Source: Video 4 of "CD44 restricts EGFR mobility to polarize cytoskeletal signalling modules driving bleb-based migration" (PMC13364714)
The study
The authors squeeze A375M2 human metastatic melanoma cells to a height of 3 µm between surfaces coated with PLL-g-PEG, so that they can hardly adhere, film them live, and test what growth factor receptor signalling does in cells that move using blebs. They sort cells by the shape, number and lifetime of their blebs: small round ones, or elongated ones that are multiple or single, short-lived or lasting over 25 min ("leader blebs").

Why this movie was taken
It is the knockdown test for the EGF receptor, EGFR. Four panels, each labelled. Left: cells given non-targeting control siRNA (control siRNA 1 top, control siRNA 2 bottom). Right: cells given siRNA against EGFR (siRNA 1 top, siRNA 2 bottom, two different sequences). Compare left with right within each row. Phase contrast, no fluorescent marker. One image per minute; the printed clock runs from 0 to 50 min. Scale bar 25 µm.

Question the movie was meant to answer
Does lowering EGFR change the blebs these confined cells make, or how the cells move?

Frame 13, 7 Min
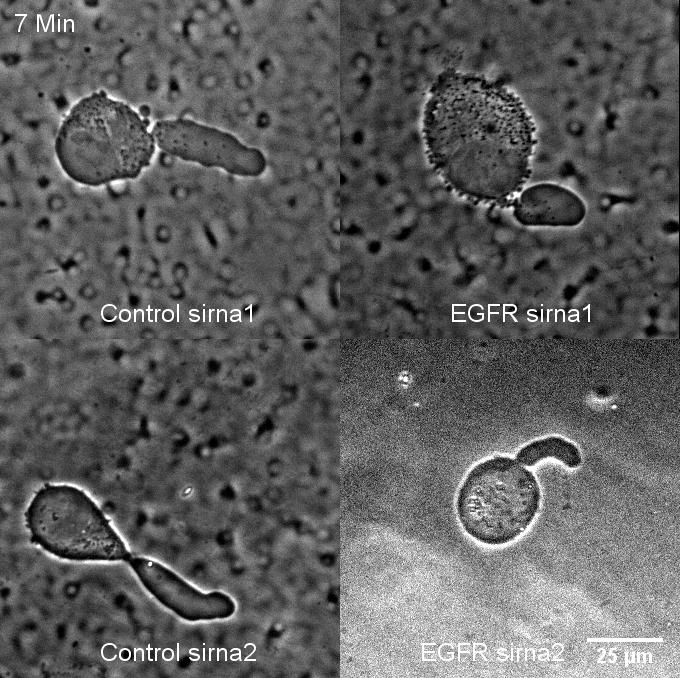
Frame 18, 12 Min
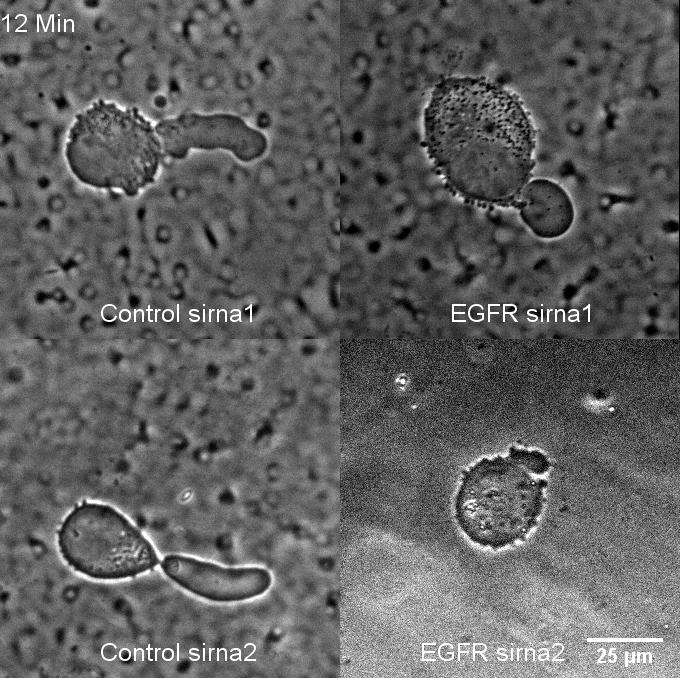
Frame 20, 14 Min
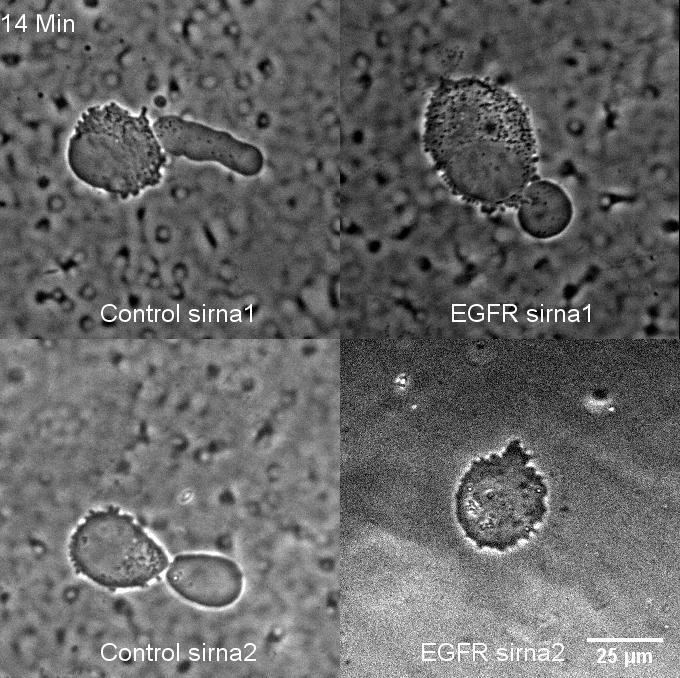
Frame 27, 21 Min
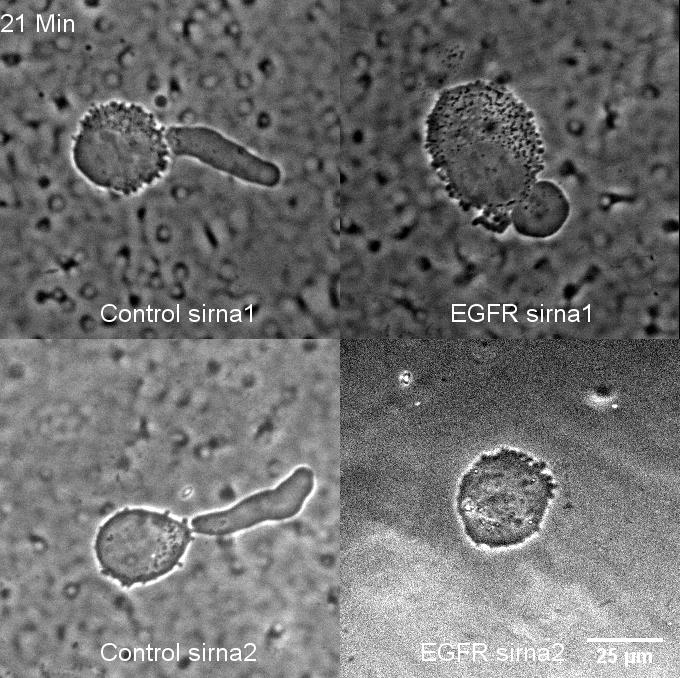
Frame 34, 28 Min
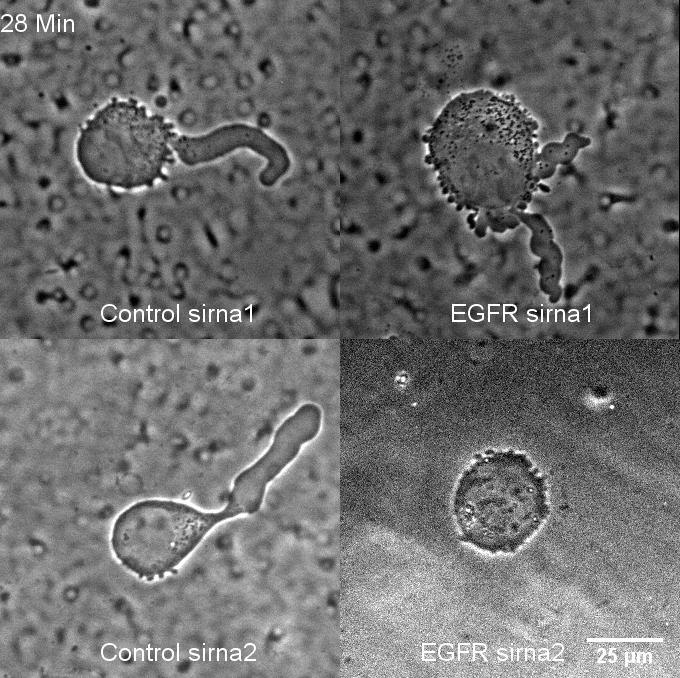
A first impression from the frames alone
Rounding followed by a new bleb from the old bleb's own tip re-aims the cell. Seen: the bleb shortens into a smooth oval by 14 min, a narrow lobe leaves its far end at a steep angle at 15 min, and by 17 min most of the contents occupy a new elongated bleb on a clearly different heading, which the cell then largely follows. Inference: rounding could be a reset that raises cortical tension until the bleb cortex breaks at a new point, so a leader bleb can turn without being replaced from the body. The EGFR siRNA 1 bleb also rounds at nearly constant area but stalls and empties while new blebs form on the body. One event per condition, so any link to EGFR is a guess.

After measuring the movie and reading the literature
A rounded bleb re-extends at a new angle
In one control melanoma cell the large leading bleb shortens to an oval without losing projected area, then pushes a lobe from its far end and flows into it on a new heading; this full sequence was seen once, the same bleb bends at its tip several times without rounding, and rounded blebs in other control cells mostly emptied.

Cause first: this movie is phase contrast at one frame per minute, so cortex breakage and tension cannot be tested. What follows is shape and heading, and the full sequence is one event in one cell.

In the Control 2 panel a confined melanoma cell follows one long bleb. Between 11 and 14 min the bleb shortens from a rod to a smooth oval (aspect ratio 3.5 to 1.5), yet its projected area stays within 2950-3339 px2 in all 12 frames measured. It reshapes; it does not drain. At 15 min a narrow lobe leaves its far end at +79 deg, and by 16-18 min the contents lie in a rod at +32 to +41 deg, against -21 deg at 10 min. The body, which was moving down and right, turns level and later upward. The first reader's description is right, and so is the point that the bleb turned without being replaced from the body. Panel brightness nearly doubles over the same minutes, which leaves a small doubt about a disturbance.

The proposed reset is not established. Of 14 hand-picked frames, 8 show tip bends of 45 deg or more, and 7 of those 8 had no oval before them. One, on the same side as the later lobe, came at 11 min, before rounding. So this bleb does not need to round to bend. Against that reading, several of these bends faded, and the largest net change of heading did follow rounding. In Video 14 one bleb swung and kept its new direction without full rounding (by eye).

Rounded or shortened blebs in control-type cells renewed at the tip in 1 of 5 events, with 1 ambiguous and 3 emptying. In EGFR-lowered cells 0 of 2 renewed. Emptying is therefore not peculiar to EGFR loss. The two treated blebs did stay round longer, about 10-12 min against about 1-4 min in the two controls timed, but these are selected example cells and the counts cannot separate the groups.

The simplest account is a leader bleb with a thinly covered, repeatedly extending tip. One cell in Video 7 shows F-tractin dense at the base and sparse at the tip, as reported for A375 cells in PMC4522647. Applying this to the present cell is inference.

Fig. 1l uses this cell; its 10-min outlines already show the new heading, but not the oval or the lobe. Extended Data Fig. 1 adds no turning data. The paper was not read end to end and the peer review file could not be read. A real single event of a familiar kind; its interest rests on counting lasting turns with and without rounding in many cells.

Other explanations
(a) Rounding raises cortical tension until the cortex breaks at a new point: about 12%. For: order of events, lobe within one 1-min frame, constant area, largest net turn. Against: 7 of 8 large tip bends without rounding; a same-side lobe at 11 min before rounding; 3 of 5 rounded or shortened control blebs emptied. Needs a tension or cortex marker at seconds resolution; cannot be run here. (b) EGFR loss blocks renewal so rounded blebs stall: about 10%. For: 0 of 2 EGFR-lowered blebs renewed and both stayed round for roughly 10-12 min, against about 1-2 min in Control 2 and about 4 min in 'Multiple' - this goes against my reading. Against: 3 of 5 control-type events also emptied; 1 of 5 versus 0 of 2 cannot separate groups; cells were chosen as examples. (c) Mechanical, focus or lamp disturbance at about 8-16 min: about 5%. For: brightness nearly doubles. Against: dirt stays in place; other bends come at steady brightness. (d) Segmentation or splice artefact: below 2%; plain in raw frames.

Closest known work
Nearest opened: PMC4522647 (Logue 2015). Same: A375 leader blebs, actin reduced at the distal tip, flow from tip to neck, myosin II nearly absent distally, migration in the direction of the bleb. Left as new: one rounding-then-tip-renewal turn, not found in the passages read. PMC13364714 (source, opened): same cell and turn in Fig. 1l outlines, sequence not described in passages read. PMC8253594 (opened): A375-M2 at 3 um, bleb retraction rates and direction autocorrelation; no tip renewal found. PMC5010735 (opened): zebrafish mesendoderm cells pause with enhanced blebbing then reorient by 56-68 deg on average; whole-cell tumbles in embryos, runs driven by actin-rich protrusions. PMC4328143 (opened): stable-bleb cells; no match for reorientation words. PMC5532237 (abstract only): Dictyostelium blebs favour concave regions; here the oval is convex. PMC9037949 (abstract only): cortex rupture in Dictyostelium bleb initiation.

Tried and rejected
Automatic whole-cell segmentation merged body, bleb and dirt; discarded for seeded watershed. Rounding as a prerequisite for a tip bend: rejected in this cell (7 of 8 large bends without it). EGFR link: not established, not refuted. Video 7 was too short to show a turn. Not run, for lack of calls or markers: heading persistence after each bend, blind scoring of all panels, cortex or tension measurement. Centrelines and body positions are hand-read; about 10 deg uncertainty (my estimate). My first version gave the EGFR siRNA1 rounded phase as about 8 min; it is about 10-12 min.

